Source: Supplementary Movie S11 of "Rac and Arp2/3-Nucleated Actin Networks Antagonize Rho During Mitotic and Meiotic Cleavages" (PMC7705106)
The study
The authors alter Rac and Arp2/3 activity in sea urchin embryos (mitosis) and sea star oocytes (meiosis) and film actin, active Rho and microtubules to test what these proteins do in cell division.

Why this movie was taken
It is one of a set comparing Rac variants during first meiosis, when an oocyte normally forms a small polar body. One live Patiria miniata oocyte was injected with RNA for Q61L/F37A Rac: Q61L makes Rac constitutively active, and F37A is an effector-binding mutation meant to block its interaction with the WAVE complex, which activates Arp2/3. White is rGBD-GFP, a rhotekin-based sensor of active Rho; red is mCherry-EMTB, which labels microtubules, including the meiotic spindle. Single panel; a 20 µm medial slab (0.5 µm steps) taken every 30 s, 30 frames. No clock or scale bar is visible in the first and last frames.

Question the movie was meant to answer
In an oocyte with this Rac variant, where and when does active Rho appear during first meiosis, and does a polar body form?

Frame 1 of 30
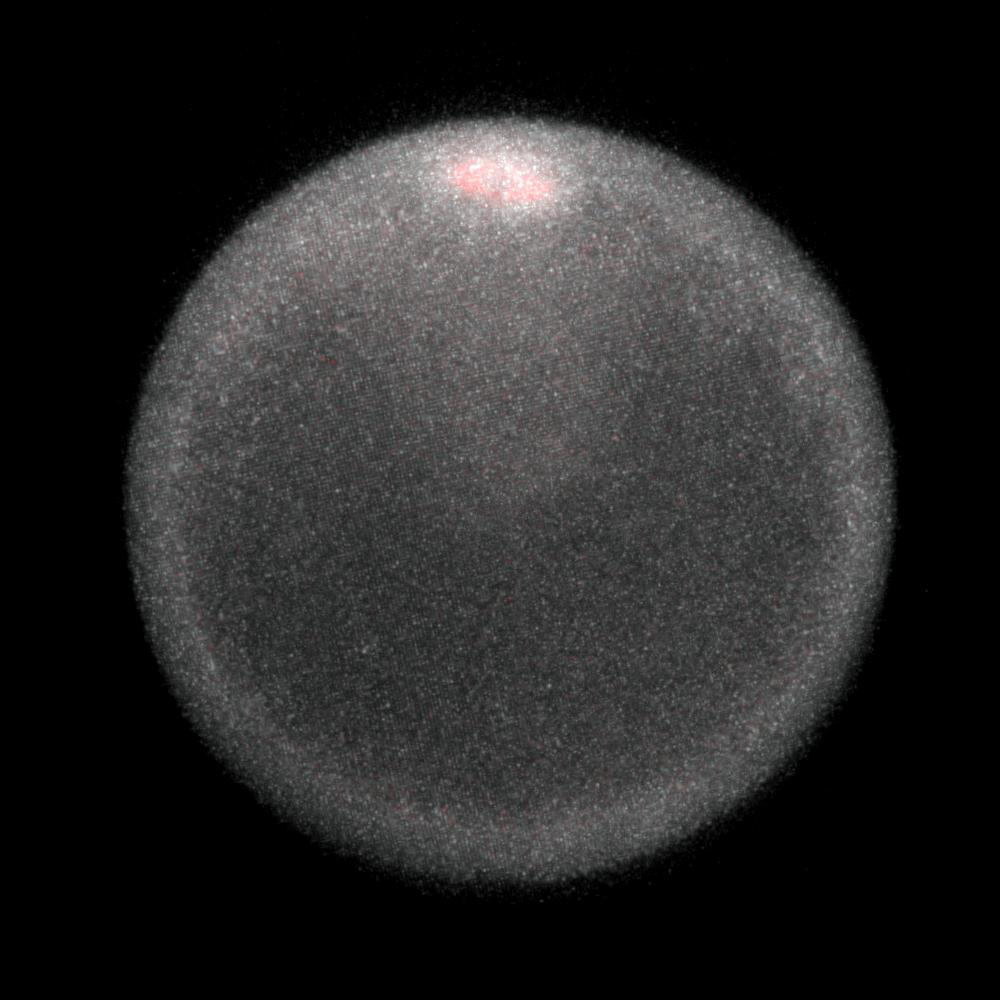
This sea star oocyte is in first meiosis, with its small spindle already anchored under the animal pole. EMTB marks the spindle as a short, compact body just beneath the surface, and no germinal vesicle remains, so the nucleus has broken down. Normally the spindle stands perpendicular to the cortex and, at anaphase, signals where RhoA is activated. Rho then drives formin-based actin assembly and myosin II contraction in a narrow ring around the outer spindle pole, pinching off a tiny polar body with one chromosome set.

Constitutively active Rac would be expected to oppose this, partly through WAVE and Arp2/3 branched actin. The F37A mutation should remove that branch, so the experiment asks whether high Rac activity alone blocks Rho and cytokinesis, or whether it needs WAVE.

For now the oocyte looks to be before anaphase. The spindle is a single mass lying roughly parallel to the surface, so it has probably not finished rotating, although projection through the slab could hide some tilt. The cell is round, with no bulge and no sharp cortical Rho zone. The rGBD haze around the spindle is probably soluble probe in organelle-poor cytoplasm rather than active Rho, which should appear at the plasma membrane.

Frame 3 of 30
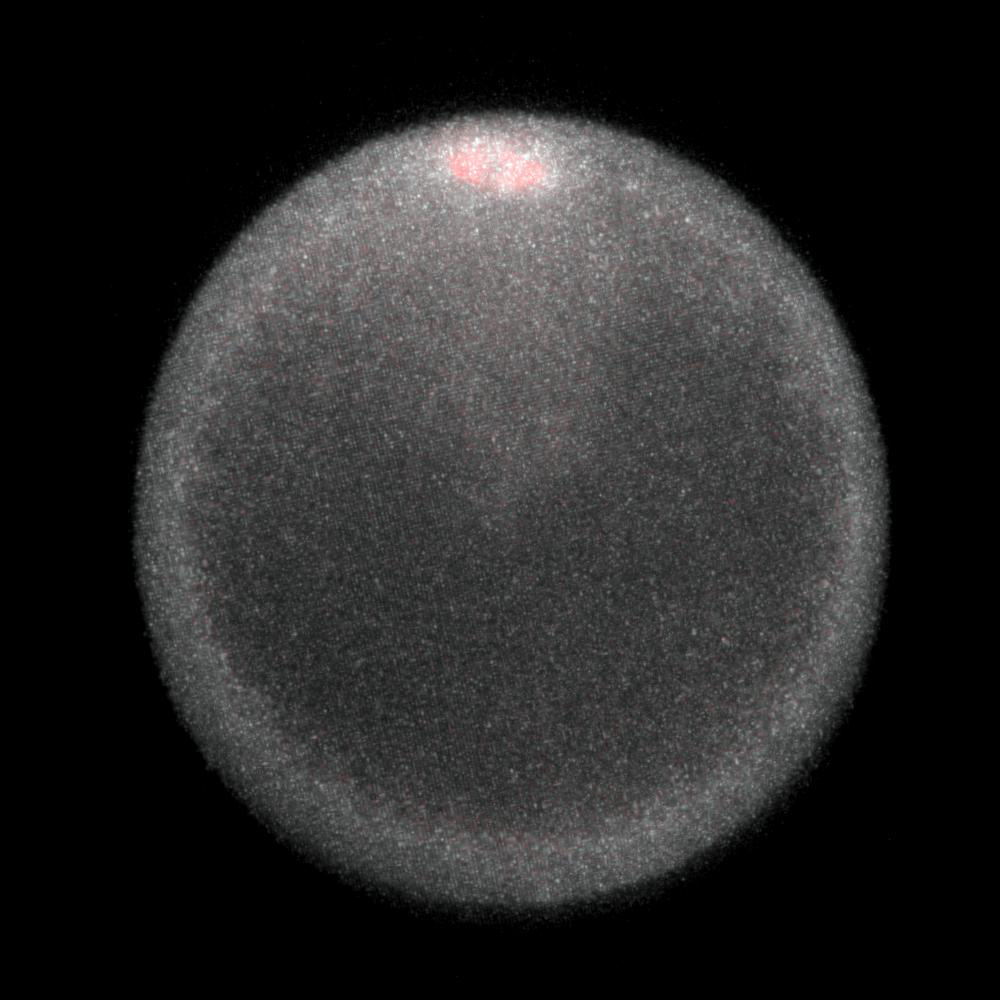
The oocyte is starting a contraction that probably begins at its vegetal side: in one minute it lengthens by about 4% along the animal-vegetal axis and narrows by about 2%. Over the same minute the rGBD haze at the vegetal rim rises by several percent while the cytoplasm does not, and the animal shoulders hardly change, so this is local rather than an overall brightening. The signal is weak and forms no sharp band, so alone it would not be convincing. Together with the lengthening, however, it fits the surface contraction wave of other sea star oocytes, in which active RhoA and myosin II travel from vegetal to animal pole as Cdk1 activity falls (PMC5636809).

The spindle also sits slightly nearer the animal surface, and EMTB now suggests two halves with a paler middle, probably where the chromosomes exclude microtubules. Its poles have not moved apart, so anaphase is not evident, and it still lies nearly parallel to the cortex. No polar body bulge has formed.

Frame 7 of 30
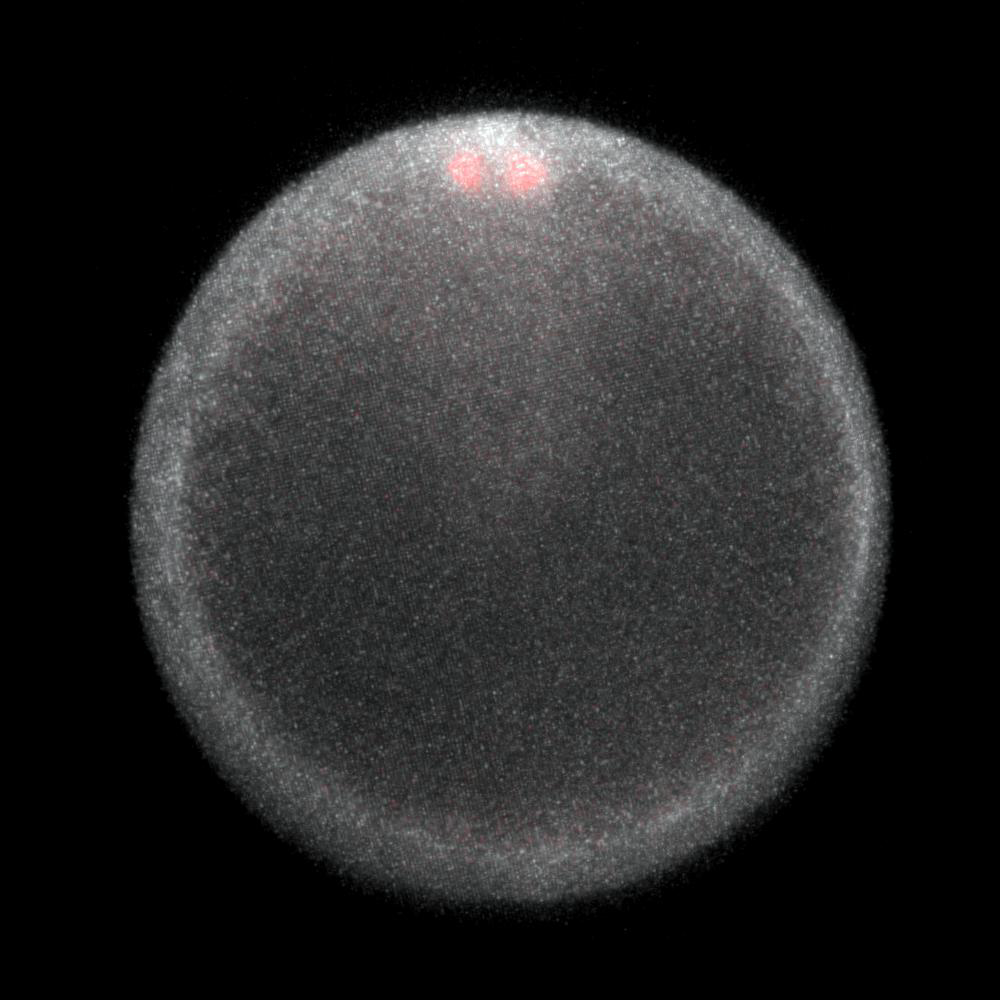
The oocyte is probably leaving meiosis I metaphase, with a weak Rho wave climbing the cortex as its spindle enters anaphase. The peripheral rGBD rises first on the vegetal side, then fades there while the equatorial cortex reaches its brightest, roughly a fifth above the start. The cytoplasmic signal falls meanwhile, so a display change does not explain it. The oocyte was longest about a minute and a half ago and has since kept most of that extra length, as expected while a contractile band passes the middle.

EMTB shows the spindle halves parting into separate rounded masses by thirty seconds before this frame, with a wide microtubule-poor gap between them. Their outer ends have hardly moved apart, so the split comes mainly from losing or shortening microtubules in the middle, perhaps as chromosomes move poleward. Both masses lie at similar depth, so the spindle still appears parallel to the cortex.

Over the same period, rGBD shifts from a halo around the spindle to a brighter patch between the gap and the animal surface. That is where spindle-directed Rho activation would be expected, but the patch is diffuse and could still include soluble probe. No polar body bulge has formed.

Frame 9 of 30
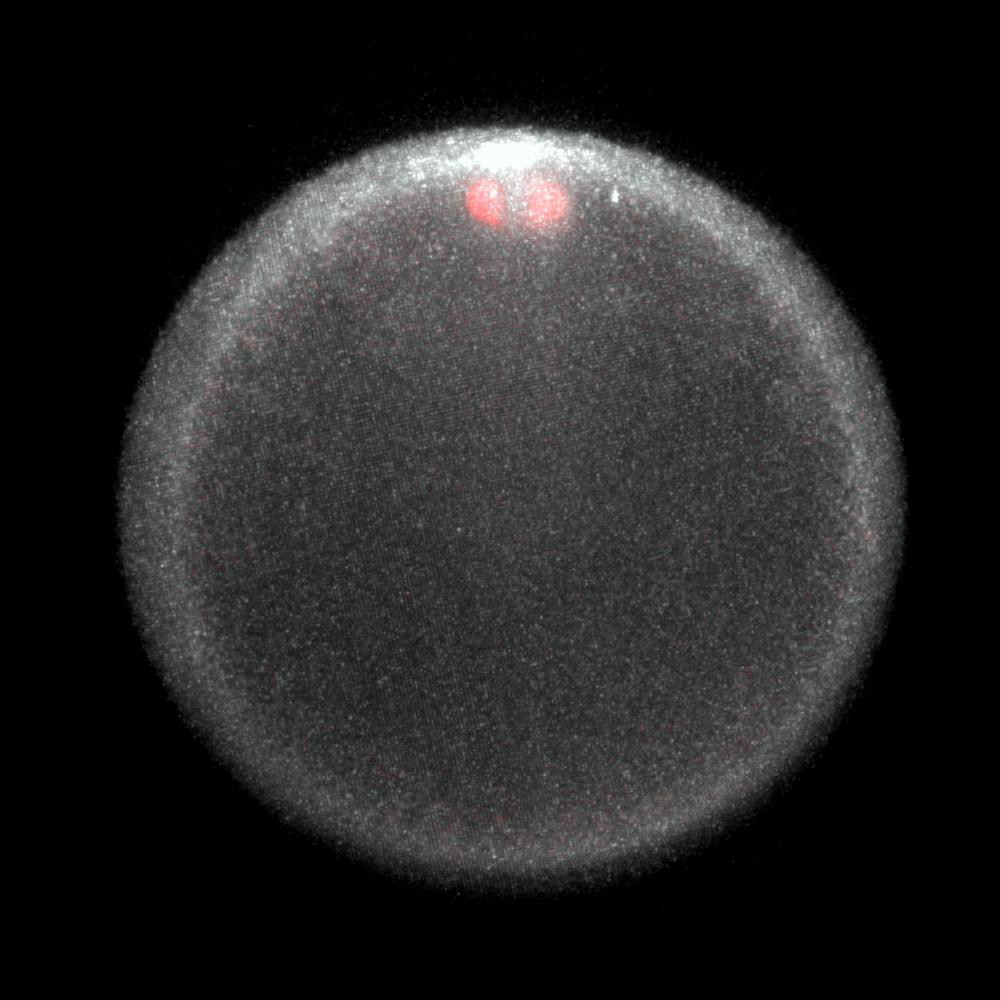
Rho is now probably strongly active at the animal cortex. Within a minute the faint rGBD patch over the gap between the spindle halves has become intense and compact, well above the peripheral haze, so soluble probe alone is a poor explanation. The anaphase spindle probably drives this through Ect2 and centralspindlin, whose signal would be strongest over the midzone. Because the spindle still lies parallel to the cortex, Rho appears as one patch over its middle rather than a zone around an outward-facing pole, although projection could merge a small ring.

The rGBD brightening on the flanks has moved from the equator to the animal shoulders, while the vegetal cortex has returned to its starting level, so a Rho wave is converging on the animal pole. The oocyte has shortened by about 4% along its axis and widened by about 3%, flattening the animal surface, probably as contraction arrives there.

The EMTB masses have moved slightly farther apart, by roughly a sixth in a minute, and sit slightly deeper below the surface. No polar body bulge has formed.

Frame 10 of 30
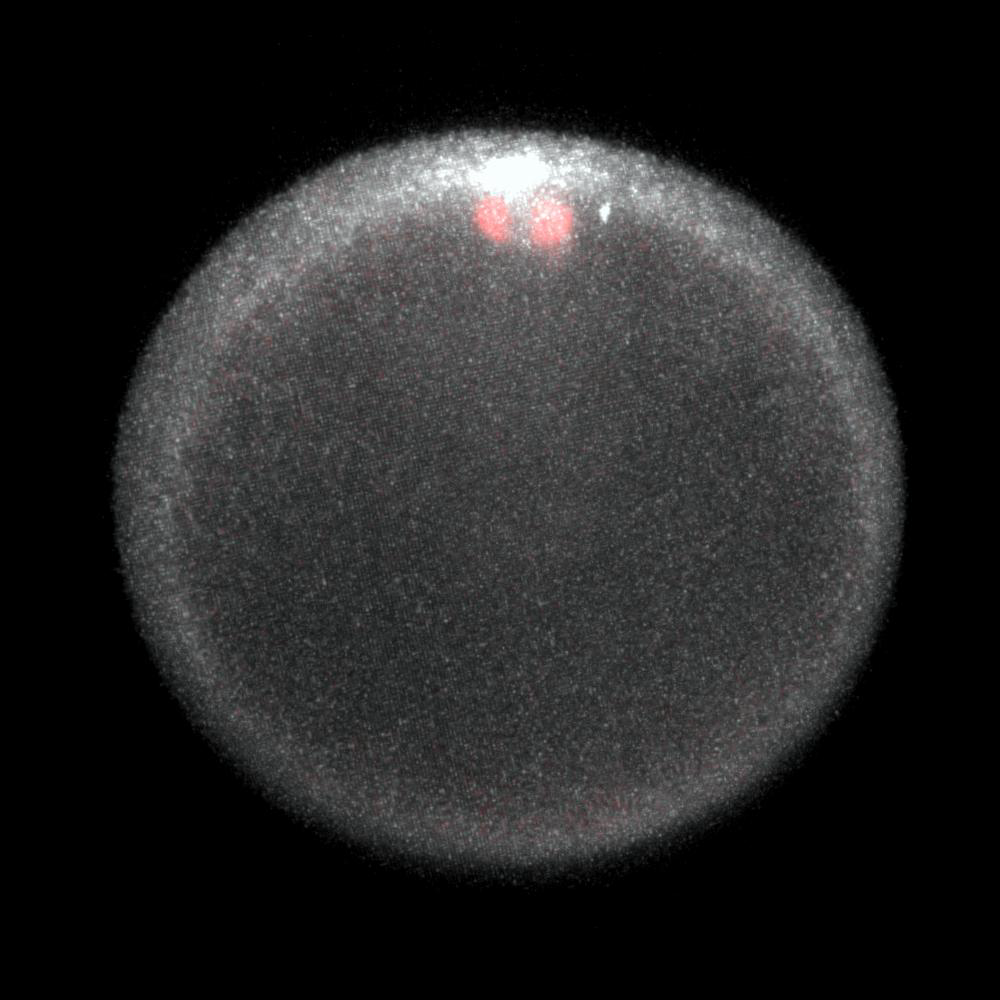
The Rho zone is still strengthening and the animal cortex is probably contracting toward it. In 30 seconds the rGBD patch over the midzone has enlarged and deepened, nearly touching the spindle masses, with a speckled fringe on either side. The shoulder signal now lies closer to the pole, as expected if the Rho wave is merging with the spindle-directed zone.

The patch and both EMTB masses have sunk together while the oocyte's outline barely moved. A bright rGBD particle beside the spindle sank too and drew closer to it, which favours local inward contraction over simple rolling. Cortex dipping inward over the midzone, hidden by a higher rim in the slab, would explain this, but some tilt of the animal pole remains possible. The oocyte is also slightly shorter and wider, continuing the flattening.

The masses have not separated further, and no outward polar body bulge has formed. Active Rac in this form has evidently not prevented strong Rho activation.

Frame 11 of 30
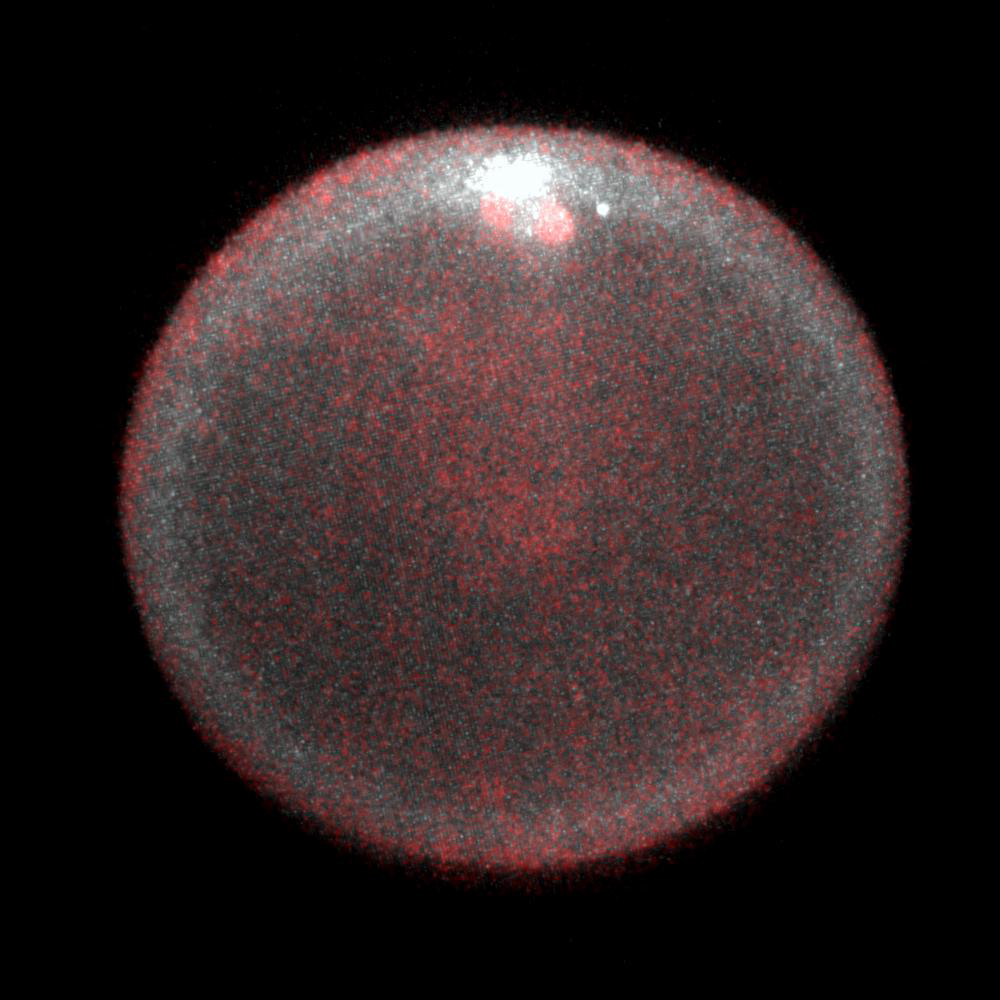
The oocyte's Rho wave is fading from the cortex while the Rho zone over the spindle holds and begins to reach inward. Flank rGBD has fallen almost to its later resting level, but the intense patch keeps its area, as expected if spindle signals now sustain it after the wave has passed. It overlaps the top of one EMTB mass, and small bright rGBD specks now lie in the gap between the masses. This would fit Rho-bearing membrane dipping toward the midzone, though signal from other depths of the slab may overlap there.

The anaphase spindle may be tilting a little. The deep edge of the overlapped mass has risen while its partner stays slightly deeper, with their spacing unchanged. Contraction may be drawing one pole outward, but the change is small and EMTB display is unreliable in this frame.

EMTB speckle suddenly fills the whole oocyte, but without resolvable filaments, so a change in detection or display scaling is more likely than microtubule assembly within 30 seconds. The oocyte has stopped shortening, and no polar body bulge has formed.

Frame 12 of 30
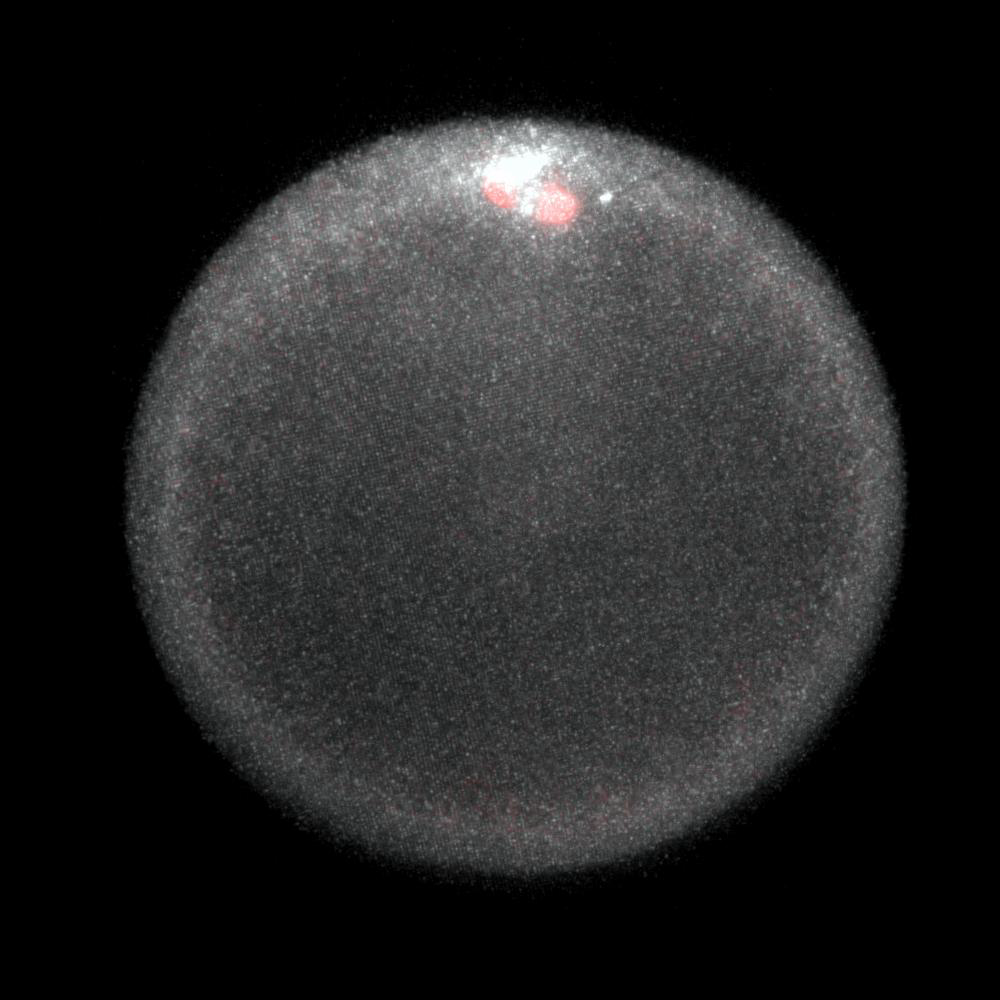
The Rho zone is now condensing and extending between the separated spindle halves, probably as contracting cortex begins to fold in over the midzone. The main rGBD patch is narrower and slanted, and the faint specks in the gap have become a brighter cluster joined to it. A furrow cutting between two side-by-side masses would fit, but so would one wall of a Rho ring around the outer mass, whose top rGBD still covers.

Both EMTB masses have moved together toward the animal surface, by more than the surface itself rose. The nearby rGBD particle also rose, so the recent sinking has partly reversed, through cortical recoil, rolling or tilt. Mass spacing and orientation hardly changed, so the late spindle rotation I suggested gains no support. The oocyte is slightly longer and narrower, easing its earlier flattening.

The oocyte-wide EMTB speckle has vanished, confirming that it was not microtubule assembly. No distinct polar body bulge has formed.

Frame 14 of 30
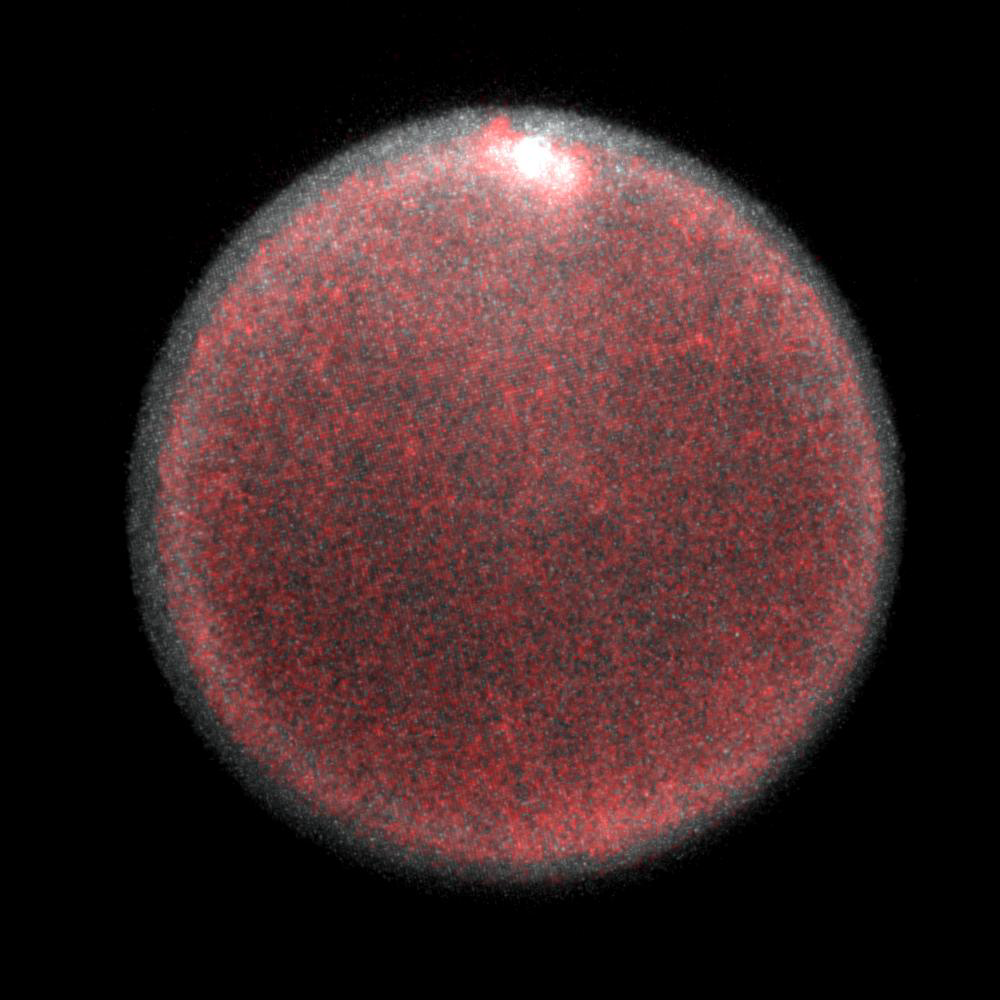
The Rho zone is contracting into the spindle midzone as the whole animal-pole assembly moves outward. Over a minute the brightest rGBD shrinks by about a third and moves from over the masses to a compact focus between them, supporting a furrow at the midzone, or a ring merged by projection. Halfway through, a slanted rGBD band spans the gap and a small speckled cluster appears almost at the animal surface above it, perhaps cortex feeding into the focus.

In the first 30 seconds both EMTB masses rise by similar amounts and the line joining them does not steepen, so shared recoil, or rolling of the oocyte, explains the motion better than rotation. Rho covers the middle of the shallower mass, leaving a separate EMTB piece on its outer side. In the next frame that outer piece seems to become a tip just beneath the surface, but EMTB brightness jumps across the whole oocyte at the same moment, so this is not evidence that one pole has turned outward. The masses may be slightly farther apart, perhaps through late anaphase elongation.

The oocyte lengthens by nearly 3% along its axis, continuing its recovery from flattening. No polar body protrudes beyond its outline yet.

